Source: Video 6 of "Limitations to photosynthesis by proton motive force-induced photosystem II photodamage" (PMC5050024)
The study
The authors use Arabidopsis thaliana plants carrying site-directed mutations in the γ-subunit of the chloroplast ATP synthase (the "minira" lines) to alter proton efflux from the thylakoid lumen, and ask how the thylakoid proton motive force influences photosynthesis.

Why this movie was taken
It is part of a three-day chlorophyll fluorescence imaging screen of whole, three-week-old plants; this is day three. Sixteen labelled panels in a 4 × 4 grid show wild type (Ws-2, top left) and 15 minira lines; numbers give the mutation, then the independent transformant. Colour is not natural: it shows calculated qE, the pH-dependent quenching of absorbed light energy, stated as blue (low) to magenta (high); some pixels appear white. White actinic light follows a 16 h sinusoidal day interrupted by fluctuations, starting at 39 and alternating between 1000 and 500 μmol photons m⁻² s⁻¹ at midday. Values were taken at the end of each light step (about 12–15 min). The clock (hours:minutes) runs from 06:17 to 21:57. No scale bar.

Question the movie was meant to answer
How does qE vary over a day of fluctuating light, and does it differ between wild type and the mutant lines?

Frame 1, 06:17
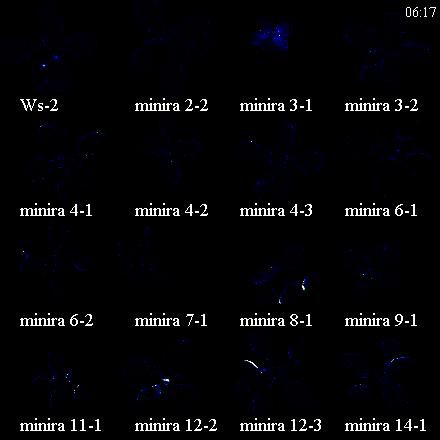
Each rosette's leaf cells are packed with chloroplasts, whose thylakoid membranes turn light into a proton gradient. Electron transport from photosystem II through cytochrome b6f loads protons into the lumen, and ATP synthase lets them out while making ATP. From other work, lumen acidification protonates PsbS and activates violaxanthin de-epoxidase, which makes zeaxanthin; together these switch the photosystem II antenna into dissipating absorbed energy as heat. That rapidly reversible quenching is qE, so each leaf's signal is an indirect readout of lumen pH. The minira mutations alter the synthase's γ-subunit, part of its rotor and, in plants, the site of its redox regulation. A line that releases protons more slowly should acidify its lumen, and engage qE, at lower light than wild type.

At 06:17, under dim dawn light, proton input is probably small enough for efflux to keep pace, and nearly all plants, Ws-2 included, show almost no qE. Minira 3-1 is the exception: its small rosette already carries weak qE across much of its leaf area, suggesting that proton efflux is restricted even now. The intense specks and thin arcs in lines such as 12-3 and 8-1 probably reflect leaf movement between the paired fluorescence images, not local quenching.

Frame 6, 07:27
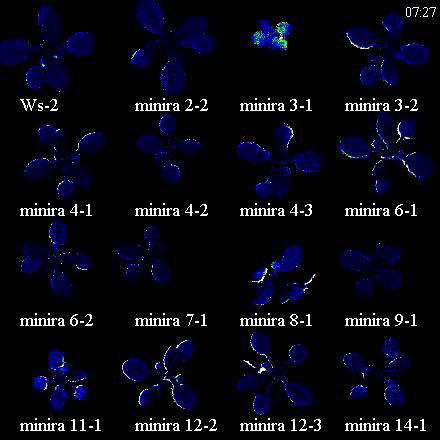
Rising morning light is now loading protons into the lumen faster than ATP synthase releases them at low lumen acidity, so pH-dependent quenching engages in every line. By 07:27 the Ws-2 leaf blades carry faint but fairly even qE, and most mutants match them. The climb is not smooth: qE rises at 06:57, slips back in several lines by 07:17, then rises further at 07:27. That reversal within one light step is what a fast, pH-gated switch should show, and it probably follows the imposed light fluctuations.

Minira 3-1 keeps its lead, reaching intermediate qE in patches across its small rosette while Ws-2 is still near the bottom of the scale, which strengthens the case for restricted proton efflux. Minira 11-1, near zero at dawn, now exceeds Ws-2, suggesting a milder restriction that shows only once proton input rises, though altered electron flow or PsbS/zeaxanthin response could also contribute. The growing bright leaf margins still fit leaf movement.

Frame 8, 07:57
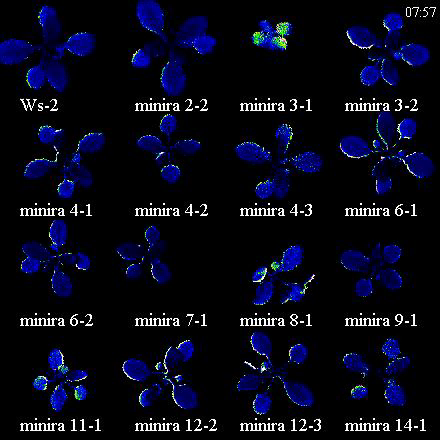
The thylakoids are following the light both down and up, with each peak higher than the last. By 07:47 qE has slipped back in Ws-2 and most mutants, probably because a dimmer step let ATP synthase drain protons faster than electron transport supplied them. By 07:57 it has rebounded above its 07:27 level in nearly every line, as expected if the brighter steps grow through the morning. This second reversal supports the fast, pH-gated switch.

Minira 3-1 barely follows the dip: its leaves hold intermediate qE at 07:47 and climb further by 07:57. Its lumen probably stays acidic even in the weaker light, although slowly reversed zeaxanthin could help sustain quenching. Minira 11-1 extends its lead over Ws-2, and one small central leaf of 8-1 and one leaf of 14-1 also reach intermediate values. Such leaf-to-leaf differences could reflect age or light interception as well as the mutation.

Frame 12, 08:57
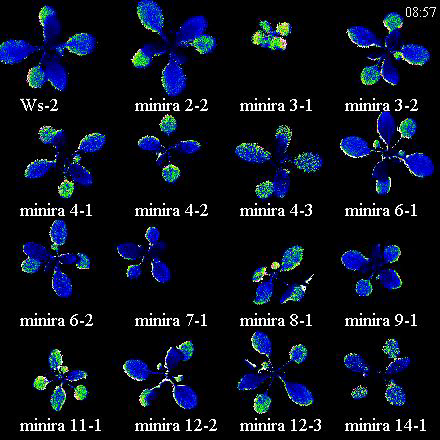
The brighter steps now push proton input well past efflux even in wild type, and the response splits by leaf. By 08:57 the small, round leaves of Ws-2, 2-2, 4-1, 4-2 and others reach intermediate qE, while many larger blades stay low. The round leaves are probably the older, juvenile ones; weaker carbon fixation would use less ATP, slow proton return through the synthase and acidify the lumen sooner, though light interception could also differ. Because Ws-2 shows this pattern too, the single high leaf of 14-1 noted earlier says little about its mutation.

Quenching still collapses across most leaves at 08:17 and 08:47, then rebounds within about 10 minutes, higher each time. Minira 3-1 dips only modestly and climbs further. Minira 11-1 behaves in between: its blades relax at 08:17 much as in Ws-2, but its two round leaves lose little of the qE they had reached at 07:57, whereas Ws-2's round leaf loses about half. The small central leaf of 8-1 now matches 3-1's outer leaves, while 7-1 remains the lowest.

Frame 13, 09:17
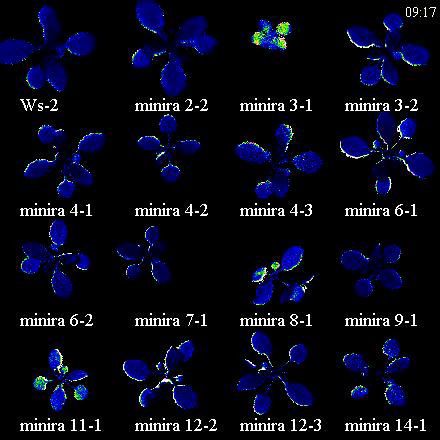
Most plants have switched pH-dependent quenching back off, presumably in a dimmer step where ATP synthase drains the lumen faster than electron transport refills it. By 09:17 the round leaves of Ws-2, 2-2, 4-1 and 4-2 have fallen almost as low as the larger blades. Their earlier lead was therefore a response to the brighter step, and any zeaxanthin they had made was not enough to hold qE up once the lumen became less acidic.

The dim step now separates the lines better than the bright one did. Minira 3-1 keeps intermediate to high qE in its outer leaves, though its inner ones fall, and 11-1 keeps intermediate qE in its two round leaves. The small central leaf of 8-1 also stays up. This fits proton efflux too slow to relieve lumen acidity, though slower PsbS/zeaxanthin relaxation could contribute. One leaf of 14-1 keeps a patch of qE beside its moving margin, but hardly more than the round leaves of 2-2, 4-3 and 6-1, so it still says little about that mutation.

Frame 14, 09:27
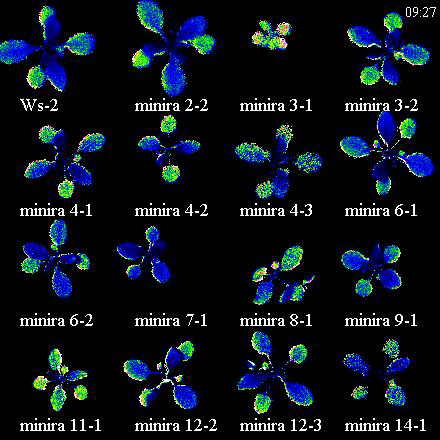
A brighter step has probably pushed proton input past efflux again, and the antenna has re-engaged heat dissipation within 10 minutes. The round leaves of Ws-2, 2-2, 4-1 and 4-2 climb from near the bottom of the scale to intermediate qE, while some larger blades rise only part way and others stay low. Protonation of PsbS can act this fast; zeaxanthin left from earlier bright steps may help, even though it could not sustain qE in the dim step.

Tiny central leaves of 4-1, 3-2 and 12-3 also rise, so older age alone cannot explain high qE, as I suggested; limited capacity to use ATP at both ends of leaf life is one possibility.

Minira 3-1 regains qE in its inner leaves and nears the top of the scale in its outer ones. Minira 11-1 now quenches in every main leaf, but 14-1 no longer stands out from wild type. Minira 7-1 stays low even in its round leaves, perhaps through weaker proton input or easier efflux.

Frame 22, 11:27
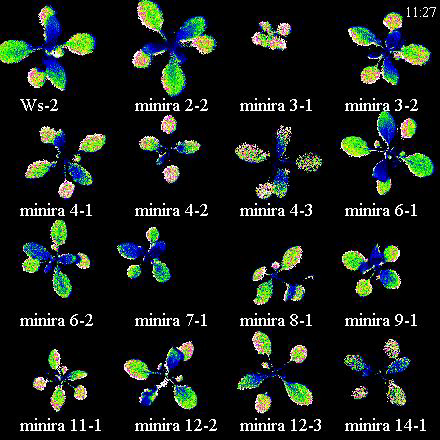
Toward midday, the bright steps drive proton input so far past efflux that pH-dependent quenching spreads from the round leaves into the large blades. By 11:27 the outer blades of Ws-2, 2-2 and 6-1 reach intermediate qE, while round leaves of many lines near the top of the scale. Parts of the inner blades stay low, especially toward their bases, perhaps from shading, leaf angle or tissue age.

Most wild-type tissue still drops to low qE in the intervening steps, so its synthase can still relieve lumen acidity. By 11:17, however, round leaves of most lines, Ws-2 included, retain more qE than at 10:17, and those of 4-3 and 6-1 retain the most among the larger plants. Rising dim-step light is the simplest explanation; zeaxanthin made in the bright steps could add to it.

Minira 3-1 is now near the top of the scale and, with 11-1 and the small leaves of 8-1, keeps substantial qE through every dip shown, further supporting slow efflux. The central leaf of 8-1 equals 3-1's outer leaves. Minira 7-1 finally reaches intermediate qE: its quenching switch works, but apparently needs stronger light. Pixel noise makes 4-3 and 14-1 harder to rank.

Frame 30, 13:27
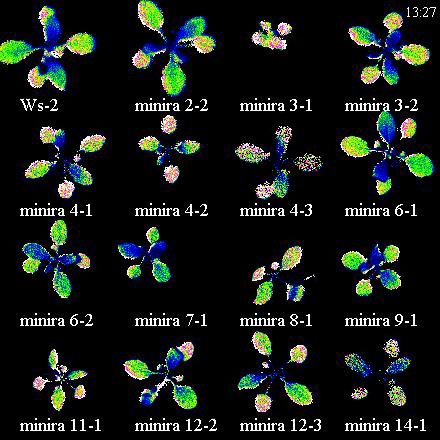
The leaves have reached a midday plateau: pH-dependent quenching keeps switching on and off, but its bright-step peaks no longer climb. Ws-2 at 12:27 and 13:27 closely matches 11:27, with round leaves high, outer blades intermediate and inner blade bases low. With midday light alternating between 1000 and 500, each step probably reaches a similar balance of proton input and efflux. Most wild-type blades still fall to low qE in the dimmer steps, with little upward drift, while round leaves keep a modest, steady remainder. That steadiness says little about zeaxanthin, because qE counts only quenching that relaxes within minutes of darkness; in related work the split was made after 3 min of dark [PMC5413553], and zeaxanthin-linked quenching that persists in darkness takes 10–30 min to decay [PMC5727089].

Minira 3-1 stays intermediate to high even at the dips and returns to the top of the scale, where any further rise would be hidden. Minira 11-1 and some leaves of 8-1 also hold qE, consistent with slowed efflux, but 8-1's uneven leaves make that case weaker. Minira 7-1 relaxes to low qE each time, as wild-type blades do, and its peaks stay below Ws-2's, so its low qE is consistent rather than a delayed morning start.

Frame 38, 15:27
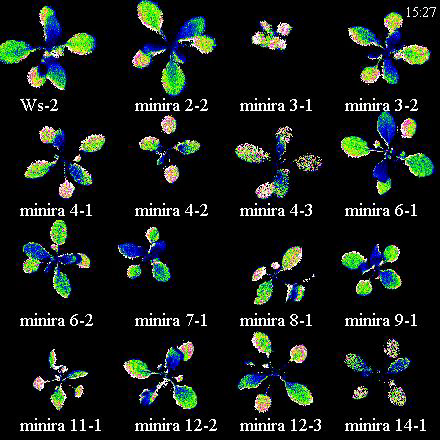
The thylakoids remain in the midday regime, cycling between lumen loading and relief, with a slight but real fall in wild-type bright-step quenching by 15:27. The round leaf and outer blades of Ws-2, and to a lesser degree 2-2 and 9-1, sit a little below their 13:27 values, while 4-1 and 4-2 hardly change. The light is passing its peak and proton input is probably easing, though greater use of ATP or a change in leaf angle could also contribute.

Four separate dips, at 13:47, 14:17, 14:47 and 15:17, each follow a full bright-step peak, and qE rebounds within 10 minutes every time. In the dips most blades return to similarly low qE, and Ws-2's round leaf goes slightly lower each time, so wild-type efflux still relieves lumen acidity after hours of strong light.

Minira 3-1 still holds intermediate to high qE at every dip, and 11-1 and parts of 8-1 keep substantial qE, so their difference from wild type persists. Round leaves of 4-1 and 4-2 also relax only partly, but so does one in Ws-2, so leaf type may explain that.

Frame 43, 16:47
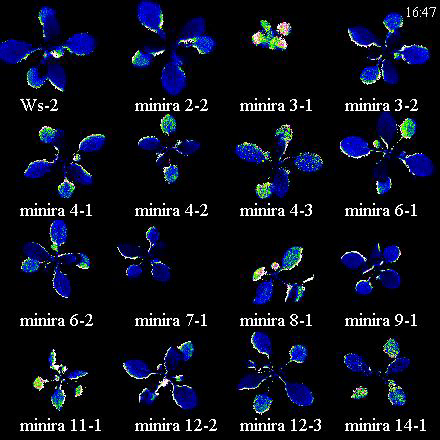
The thylakoids complete two more cycles of lumen loading and relief, so the low qE at 16:47 reflects a dimmer step, not an exhausted quenching machinery. Ws-2 and most mutants regain strong qE at 15:57 and 16:27, each within 10 minutes of a low. Their peaks stay close to the 15:27 level; in Ws-2 this remains somewhat below late morning, while 4-1 and 4-2 nearly match it. Afternoon bright steps therefore still drive proton input well past efflux.

The dim steps also show the waning light: round leaves of Ws-2, 4-1 and 4-2 relax somewhat further at 16:47 than at 16:17, as expected if smaller proton input lets ATP synthase drain the lumen more completely.

Minira 3-1 still holds high qE in its outer leaves, though its inner ones fall to intermediate. Minira 11-1 now retains qE mainly in its round leaves, and 8-1 mainly in its small leaves. Slow efflux therefore looks strongest in 3-1, while leaf type contributes in the others: round leaves of 4-3, 6-1 and 14-1 also stay partly quenched, more so than Ws-2's.

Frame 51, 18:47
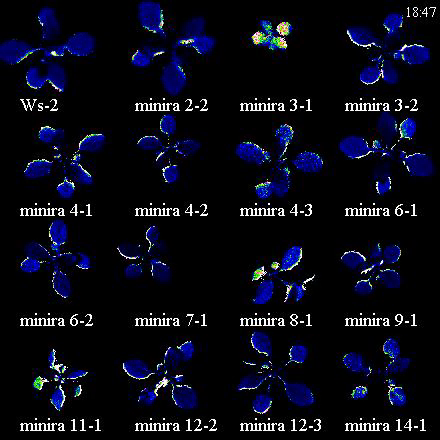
The thylakoids are unloading for the evening: as the light wanes, proton input exceeds efflux by less at each bright step and falls well within ATP synthase's capacity at each dim one. From 16:57 to 18:27, successive bright-step peaks in Ws-2 and most mutants decline, with large blades slipping toward low qE while round leaves come down to intermediate values. Dim-step lows deepen too: the round leaves of Ws-2, 4-1 and 4-2, partly quenched at 16:47, are nearly as low as the blades by 18:47.

The 18:47 low closely matches 09:17, at roughly the mirror time around midday. The peaks are less symmetrical: at 16:57, three hours after midday, Ws-2, 2-2 and 9-1 quench less than at 10:57, three hours before it, whereas 4-1 and 4-2 are almost unchanged. Wild-type lumens probably stay less acidic for the same afternoon light, perhaps because ATP is used faster, though changed leaf angle could also do this. Damage cannot be judged here, because qE leaves out slowly reversible quenching.

Minira 3-1 still holds intermediate to high qE in its outer leaves, but its inner ones now relax substantially, so its efflux is probably slowed rather than blocked. Minira 11-1 retains clear qE mainly in one round leaf, 8-1 in two small leaves.

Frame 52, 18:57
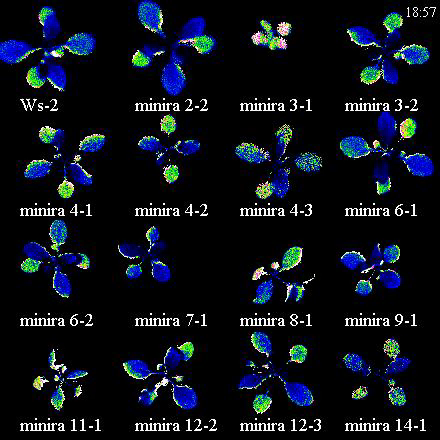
A brighter evening step has probably pushed proton input past efflux again, and the antenna re-engages heat dissipation within 10 minutes. Round leaves of Ws-2, 2-2, 4-1, 4-2 and 12-3 climb from near the bottom of the scale to intermediate qE, while most large blades rise only slightly. The waning light therefore still overloads the lumen where proton relief is most limited, perhaps because these leaves use less ATP.

In Ws-2, qE lies between its 08:57 and 09:27 levels, as expected near the mirror point of the day, so its switch has not weakened. The round leaves of 4-1 and 4-2 quench more than they did at either time. Zeaxanthin kept from the day could favour that quick return, since it can act as a memory of earlier strong light [PMC5727089]; lower ATP use in these leaves is an alternative.

Minira 3-1 returns near the top of the scale in its outer leaves and to intermediate in its inner ones, as slow efflux predicts. The small leaves of 8-1 also climb high, and the round leaves of 4-3 and 6-1 exceed Ws-2's. Minira 7-1 responds more weakly than Ws-2, while 9-1 nearly matches it.

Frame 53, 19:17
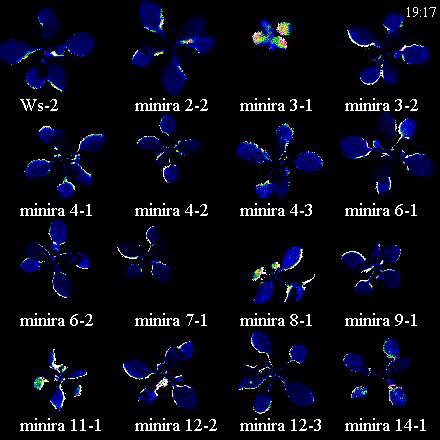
Proton input has probably fallen well below ATP synthase's capacity in a dim evening step, so the lumen drains and the antenna stops dissipating heat almost everywhere. By 19:17, the round leaves of Ws-2, 2-2, 4-1 and 4-2, at intermediate qE 20 minutes earlier, match the large blades near the bottom of the scale. The difference between leaf types vanishes, so it depends on proton input exceeding what each leaf can relieve. Any zeaxanthin left from the day is not holding qE up.

Minira 3-1 keeps intermediate to high qE in its outer leaves, while its inner ones drop to low values. Its efflux is probably slow enough to overload the lumen even now, but only in leaves with the least capacity for relief. The small leaves of 8-1, one round leaf of 11-1 and, weakly, one of 14-1 also hold qE.

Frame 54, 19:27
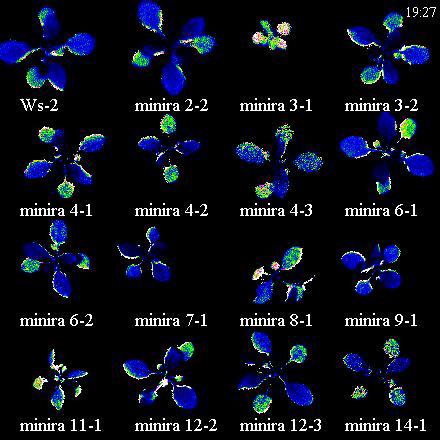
A brighter evening step has probably pushed proton input above efflux once more, and the antenna re-engages heat dissipation within 10 minutes. The round leaves of Ws-2, 2-2, 3-2, 4-1, 4-2 and 12-3 return from near the bottom of the scale to low or intermediate qE, while most large blades gain only a little. The quenching switch therefore remains ready late in the day, and the 19:17 low was relaxation rather than the evening shutdown.

Ws-2's lower round leaf responds unevenly: its outer part quenches while the side beside the neighbouring blade stays low. Local light, through shading or leaf angle, probably contributes to differences that I have put down to whole-leaf ATP use.

Minira 3-1 nears the top of the scale in its outer leaves and regains intermediate qE in its inner ones, and 8-1's small leaves climb high, as slow efflux would predict. Round leaves of 4-3 and 6-1 reach about twice Ws-2's level on the scale. Minira 9-1 responds about as much as Ws-2; 7-1 stays somewhat lower, mainly in its large blades.

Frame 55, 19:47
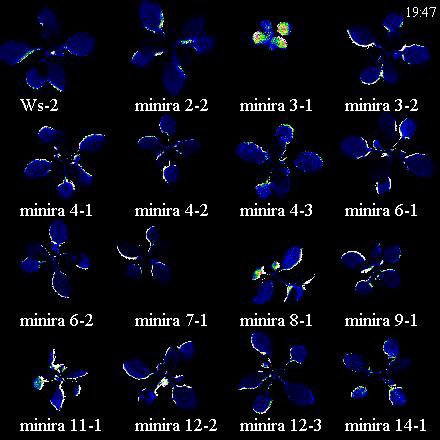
Proton input has probably dropped well below what ATP synthase can release, so the lumen drains and heat dissipation shuts off across nearly every rosette. By 19:47 the round leaves of Ws-2, 2-2, 4-1 and 4-2 have lost the intermediate qE they held at 19:27. Even the large blades, already low, sink closer to zero, as expected if the evening light is now weak enough to leave little lumen acidity anywhere.

Minira 3-1 relaxes only partly. Its inner leaves go low, while its outer ones fall to intermediate values with high centres, so even slow efflux is beginning to catch up with the shrinking input. The small leaves of 8-1 still hold clear qE, and one round leaf of 11-1 holds a little.

Earlier notes leaned on the mutation to explain 3-1, but 3-2, an independent transformant carrying the same mutation, relaxes like Ws-2; how much γ-subunit each line makes may matter too.

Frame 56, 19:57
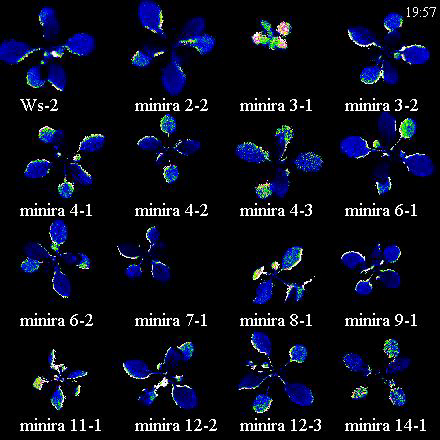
A brighter evening step has probably pushed proton input past efflux again, but only narrowly. The antenna re-engages heat dissipation within 10 minutes, and round leaves of Ws-2, 2-2, 4-1 and 4-2 regain only low to intermediate, patchy qE, less than at 19:27. Their large blades barely rise, so in most wild-type tissue ATP synthase can now nearly keep pace even in the bright step. Minira 9-1 responds about as much as Ws-2; 7-1 also rises, to a somewhat lower level.

The same modest light still strongly acidifies the lumen where relief seems poorest: 3-1's outer leaves return near the top of the scale, its inner ones reach intermediate qE, and 8-1's small leaves and one round leaf of 11-1 climb high. Round leaves of 4-3 and 6-1 and one leaf of 14-1 also exceed Ws-2's. Minira 3-2 again behaves much like Ws-2. The leaves of 3-1 are unusually small, so stunted growth, perhaps itself a result of impaired synthase, could add to its quenching through low ATP use.

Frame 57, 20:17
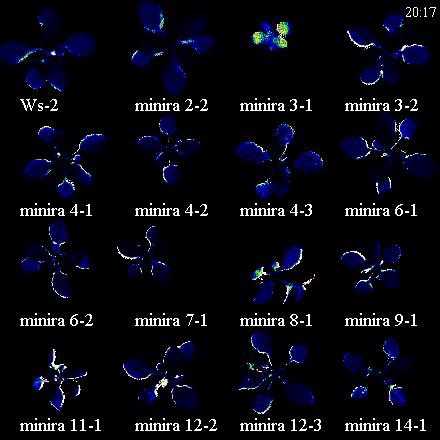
Proton input has probably fallen so low in this dim evening step that ATP synthase can drain the lumen almost completely, and heat dissipation shuts off nearly everywhere. The round leaves of Ws-2, 2-2, 4-1 and 4-2 lose their patchy 19:57 qE by 20:17, and many large blades fade toward zero, approaching the dawn state. The bright rims still fit leaf movement, since the leaf interiors beside them are dark.

The weaker light now separates the mutants further. The round leaf of 11-1, high at 19:57, drops to low qE, so any restriction there can still be relieved when input is small; 8-1's small leaves keep only patches. Minira 3-1's outer leaves fall from near the top of the scale to intermediate, and its inner ones to low. Its inner leaves can thus switch quenching off within 20 minutes, which makes a general failure of PsbS/zeaxanthin relaxation less likely and a persistently acidic lumen in the outer leaves more likely.

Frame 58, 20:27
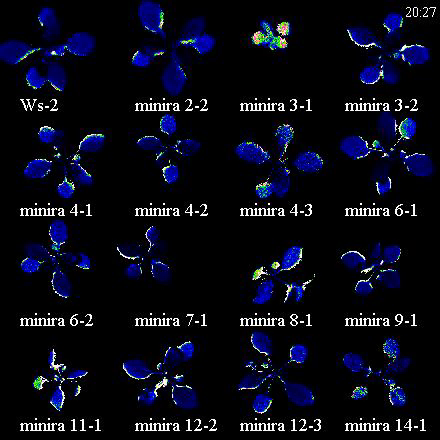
A brighter evening step has probably raised proton input again, but in wild type it now barely outpaces ATP synthase. By 20:27 the round leaves and large blades of Ws-2 and 2-2 have gained only a little qE and stay low, and the round leaves of 4-1 and 4-2 no longer regain the patchy intermediate values of 19:57. The bright-step peak is still shrinking, and the low, fairly even qE in Ws-2 resembles 07:57, so the plants are retracing the morning in reverse.

With wild type so low, slow proton relief is easier to see. Minira 3-1's outer leaves climb back to high qE and its inner ones to low or intermediate, while the small leaves of 8-1 and one round leaf of 11-1 regain intermediate or higher values. One round leaf of 14-1 again exceeds Ws-2's, as it has in both dim and bright evening steps, though pixel noise and its moving margin call for caution. Minira 7-1 stays below Ws-2, while 9-1 is close to it.

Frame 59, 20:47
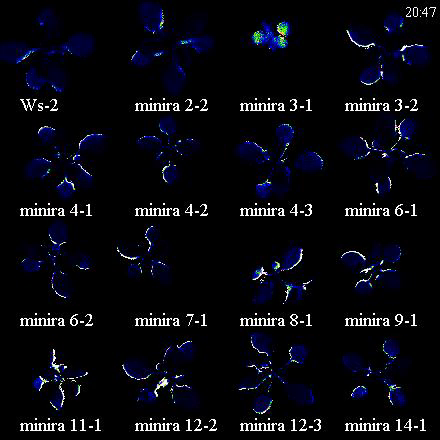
Proton input in this dim step has probably become so small that ATP synthase can drain the lumen with capacity to spare, so wild-type antennae have almost stopped dissipating energy as qE. By 20:47 the large blades of Ws-2 and 2-2 are barely above zero and the round leaves of 4-1 and 4-2 only slightly higher, close to the dawn state. Leaf type now matters little, as expected when no leaf is overloaded.

Minira 3-1 alone keeps clear qE across whole leaves. Its outer leaves fall from high to intermediate and its inner ones to low, so even its most quenched tissue loses some lumen acidity within 20 minutes. That fits efflux that is slowed rather than blocked, although slowly relaxing zeaxanthin could support the remainder. The small leaves of 8-1 keep only patches, and 11-1's round leaf drops to low qE. The 14-1 leaf that stood out at 20:27 also goes low. It had held more qE than Ws-2 in dim steps for much of the day, so its difference is mild rather than confined to one light level, and in a single noisy leaf it may not come from the mutation.

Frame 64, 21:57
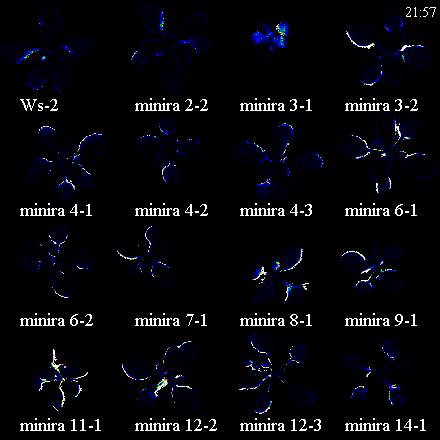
The photosynthetic day is closing: proton input in both bright and dim steps now probably falls within ATP synthase's capacity, so almost no leaf acidifies its lumen enough to engage qE. The brighter steps still lift qE, but each peak is weaker. Ws-2 and most mutants brighten faintly at 20:57, less at 21:27 and barely at 21:57, when their blades are close to the dawn state.

Minira 3-1 follows the same decline from a higher level. Its outer leaves reach high qE at 20:57 but mostly low values by 21:47, with only a slight recovery at 21:57; one outer leaf keeps an intermediate patch. Even its most quenched tissue can therefore largely switch qE off, supporting slowed rather than blocked efflux. The small leaves of 8-1 keep traces, and 11-1's round leaf loses its qE.

Over the day, qE followed the light up and down, though Ws-2's afternoon peaks fell below its late-morning ones, and 3-1 stayed the most quenched rosette. Because qE reports lumen pH only indirectly, confirming slow efflux would require measuring proton conductivity.

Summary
Thylakoid electron transport loads protons into the lumen and ATP synthase releases them. From other work, lumen acidity activates PsbS and zeaxanthin formation, so the antenna sheds energy as heat; qE therefore reports the proton balance indirectly. At 06:17 qE was near zero except in minira 3-1. From 06:57 it rose with the morning light, in pulses that follow the imposed light steps. By 09:27 round leaves of Ws-2 and most lines reached intermediate qE, and by 11:27 large outer blades joined them. Ws-2's peaks levelled off at about 11:27–13:00 and then eased, while some lines such as 4-1 and 4-2 held theirs until about 16:27. Most wild-type tissue switched qE off in each dim step and regained it within about 10 minutes of a low. From 16:57 peaks shrank faster and dips deepened, and by 21:57 nearly all plants were back near the dawn state. Minira 3-1 stayed the most quenched rosette throughout, probably because its synthase releases protons slowly, yet even its leaves had largely relaxed by 21:57.

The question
The movie answers the first half clearly. qE follows the daily light curve and its fluctuations, low at 06:17 and 21:57, with rapid reversals such as 09:17–09:27 and 19:47–19:57. The curve is not quite symmetrical: Ws-2 quenches less at 16:57 than at 10:57, three hours either side of midday.

It answers the second half partly. Minira 3-1 clearly exceeds Ws-2, especially in dim steps (18:47, 19:47), where Ws-2 relaxes but 3-1's outer leaves do not. Minira 11-1 and 8-1 exceed it in some leaves, and 8-1's small central leaf equals 3-1. Round leaves of 4-3 and 6-1 and one of 14-1 relax less than Ws-2's from about 11:17. Minira 7-1 quenches less; most others, including 3-2 and 9-1, resemble Ws-2. Each line is represented by one plant of varying size, the scale saturates, and noise or leaf movement obscures some pixels. The movie cannot show why lines differ.

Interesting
Minira 3-1 and 3-2 carry the same mutation, yet only 3-1 is small and strongly quenched (09:27, 19:47). In the companion qE movies of days one and two, 3-1 is again far above 3-2, even in constant light of 100. The cause is a guess: γ-subunit expression, insertion site or stunting. Other Arabidopsis plants short of assembled ATP synthase show low proton conductivity and high heat dissipation [PMC9806626]. Immunoblots, proton conductivity from electrochromic shift decay, and further transformants would test it.

Round, probably juvenile leaves quench more than large blades even in Ws-2 (09:27). The difference vanishes in weak dim steps (09:17, 18:47) but persists in midday ones (13:17). I am confident of the pattern, less of its cause: lower ATP use, light interception or shading. Gas exchange and lumen pH measurements on flattened, evenly lit leaves of known age would separate these.

Minira 7-1 quenches less than Ws-2 in bright steps all day, yet reaches intermediate qE by 11:27. Its switch works, so it may have easier proton efflux, weaker electron transport or less PsbS. A different γ-subunit mutant, cfq, has faster efflux and less qE [PMC5413553], so the first is plausible. I am moderately sure of the difference, seen in one plant. Replicates measuring electron flow, proton conductivity and PsbS would test it.

